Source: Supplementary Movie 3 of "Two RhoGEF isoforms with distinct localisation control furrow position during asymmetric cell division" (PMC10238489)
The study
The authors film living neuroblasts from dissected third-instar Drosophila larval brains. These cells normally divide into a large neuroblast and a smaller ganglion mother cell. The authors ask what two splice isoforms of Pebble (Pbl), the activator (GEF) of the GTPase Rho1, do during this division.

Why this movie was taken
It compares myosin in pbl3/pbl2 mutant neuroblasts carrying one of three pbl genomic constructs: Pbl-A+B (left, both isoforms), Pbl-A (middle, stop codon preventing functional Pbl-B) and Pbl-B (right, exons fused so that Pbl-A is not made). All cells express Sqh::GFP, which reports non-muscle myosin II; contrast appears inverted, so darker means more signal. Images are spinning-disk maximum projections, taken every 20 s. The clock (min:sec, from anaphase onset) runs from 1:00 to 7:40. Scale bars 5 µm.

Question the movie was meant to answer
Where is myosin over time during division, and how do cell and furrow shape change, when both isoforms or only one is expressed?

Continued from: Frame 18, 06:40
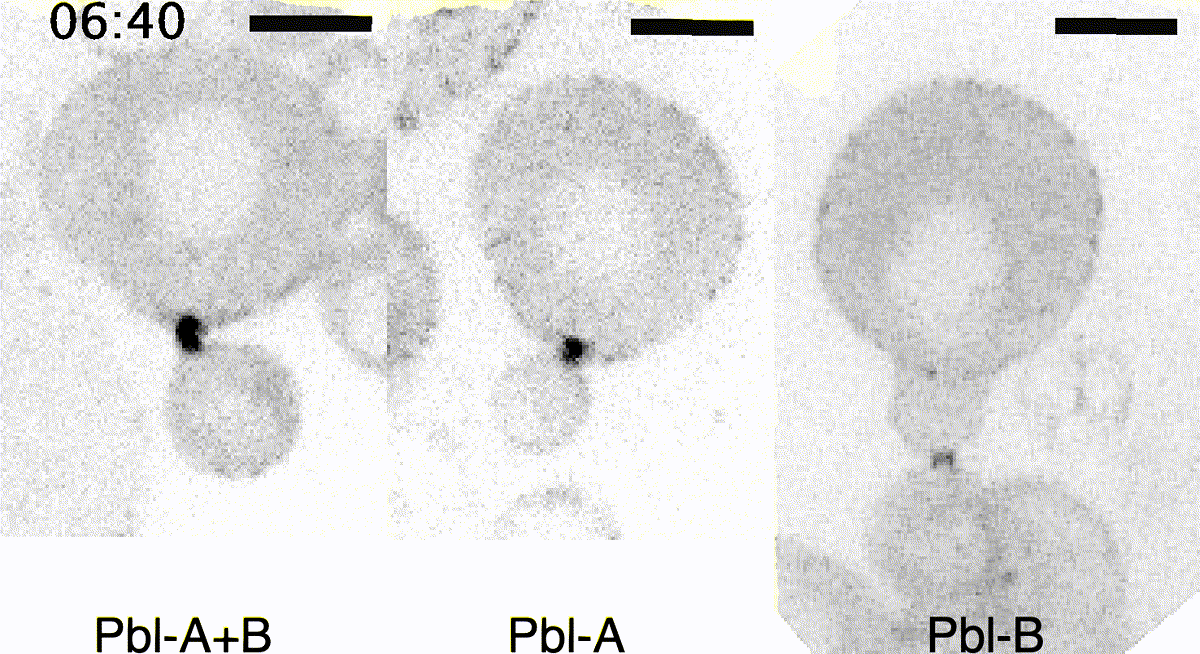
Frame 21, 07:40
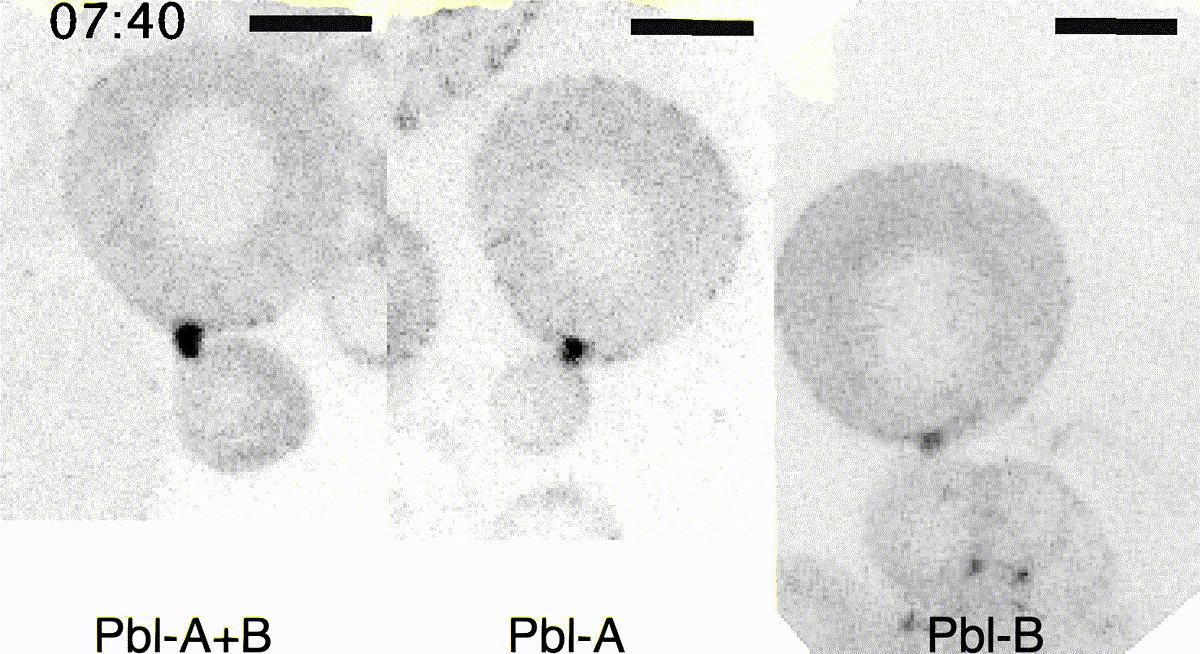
The Pbl-B neuroblast finishes absorbing its displaced lobe, so Pbl-B alone now reaches the large-and-small layout that the cells with Pbl-A reached minutes earlier. By 7:00 the waist above the lobe has opened into a pear-shaped taper; by 7:20 the cell is nearly round and has settled several micrometres toward its bud. With little cortical myosin left to hold the waist, ordinary surface tension probably empties the tightly curved lobe into the larger cell. This strengthens the view that the waist was a reversible constriction. The ring at the bud neck survives: its foci merge into one dot about 1 µm across that brightens again by 7:40, and at 7:20 a thin arc of myosin briefly lines the cortex beside it. The dot remains fainter than the Pbl-A+B plug, and Sqh::GFP cannot show whether the connection is sealed.

The Pbl-B nuclear zone stays about 4.5 µm across, so this rounding comes after nuclear re-formation rather than with it. With both isoforms, the plug persists while the bud nestles against the neuroblast. The Pbl-A image still repeats its 6:00 view and says nothing about later ring stability.

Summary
These neuroblasts divide by focusing cortical myosin, activated downstream of Pbl and Rho1, into a basally placed ring. At 1:00 all three cells have myosin-poor apical poles and myosin-rich flanks. By 2:00 the Pbl-A ring is compact and the Pbl-A+B furrow is ingressing, whereas Pbl-B alone builds a broad, funnel-shaped contractile zone. Pbl-A pinches first, but its ring then pauses and the Pbl-A+B neck is the narrower by 2:40. By 3:20, myosin is spreading over the neuroblast cortex in both cells with Pbl-B, while Pbl-A alone keeps it mostly at the furrow. With Pbl-B alone, the furrow then loses myosin, and the neuroblast moves off on a bridge reaching about 8 µm by 4:40. Pale, probably nuclear, zones are clear by about 5:00, and cortical myosin falls by 5:40–6:20. The Pbl-B neuroblast reopens a pinched upper waist at 6:20 and absorbs the displaced lobe by about 7:20, while a small ring at the bud neck slowly closes to a dot. All three cells end with a large and a small daughter, though final sealing is not visible.

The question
The movie answers this partly: the spatial differences are clear, but there is one cell per genotype. With both isoforms, myosin moves from the flanks to a tight furrow (1:00–2:40), also spreads over the cortex (3:20–4:40), then remains as a plug. With Pbl-A alone, it stays concentrated in a compact ring that starts early but finishes no sooner, with little cortical spread (2:00–5:40). With Pbl-B alone, the furrow is broad and weak (2:00–3:20), cortical myosin is strong (3:20–5:00), and the neck stretches before recovering (4:40–7:40). Pbl-A probably focuses ring myosin, and Pbl-B supports its cortical spread. Tilt and projection limit comparisons of width and closure, and the Pbl-A image repeats its 6:00 view from 6:20 on.

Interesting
1. The Pbl-B neuroblast pinches above a lobe, then reopens that waist as its basal myosin crescent fades (4:40–7:20). Broad lateral myosin rings can form pseudo-cleavage furrows in neuroblasts with trailing chromatids (PMC5569077); strong cortical myosin beside a weak ring might do the same here, with relaxation as the correction. Confidence is moderate. A membrane marker in full 3D, with Rho kinase inhibited or activated after 4:40, could test this, and a chromatin marker would exclude trailing chromatids.

2. The Pbl-A bud stays about 4 to 4.5 µm wide, while the Pbl-A+B bud grows from about 5 to 6 µm between 2:40 and 3:20. Most of that growth precedes the peak of neuroblast cortical myosin near 4:00, so furrow and flank contraction is a better candidate than polar contraction for pushing cytoplasm into the bud. Confidence is low, since the neuroblasts also differ in size. Volumes from many cells, plus cytoplasmic flow tracking, would test it.

3. Nuclear zones become clear at 4:40–5:00 in all three cells despite very different furrows, and cortical myosin then fades while the Pbl-B ring at the bud neck goes on closing. In other work, cortical myosin ends as Pebble is taken into the re-formed nucleus (PMC5569077), and a separate neuroblast of this study shows GFP::Pbl-B entering the nucleus near 5:00. Nuclear import might thus switch off cortical contraction but not the ring. Confidence is moderate. Import-deficient Pbl-B, filmed with Sqh::GFP and a nuclear-envelope marker, could test it.

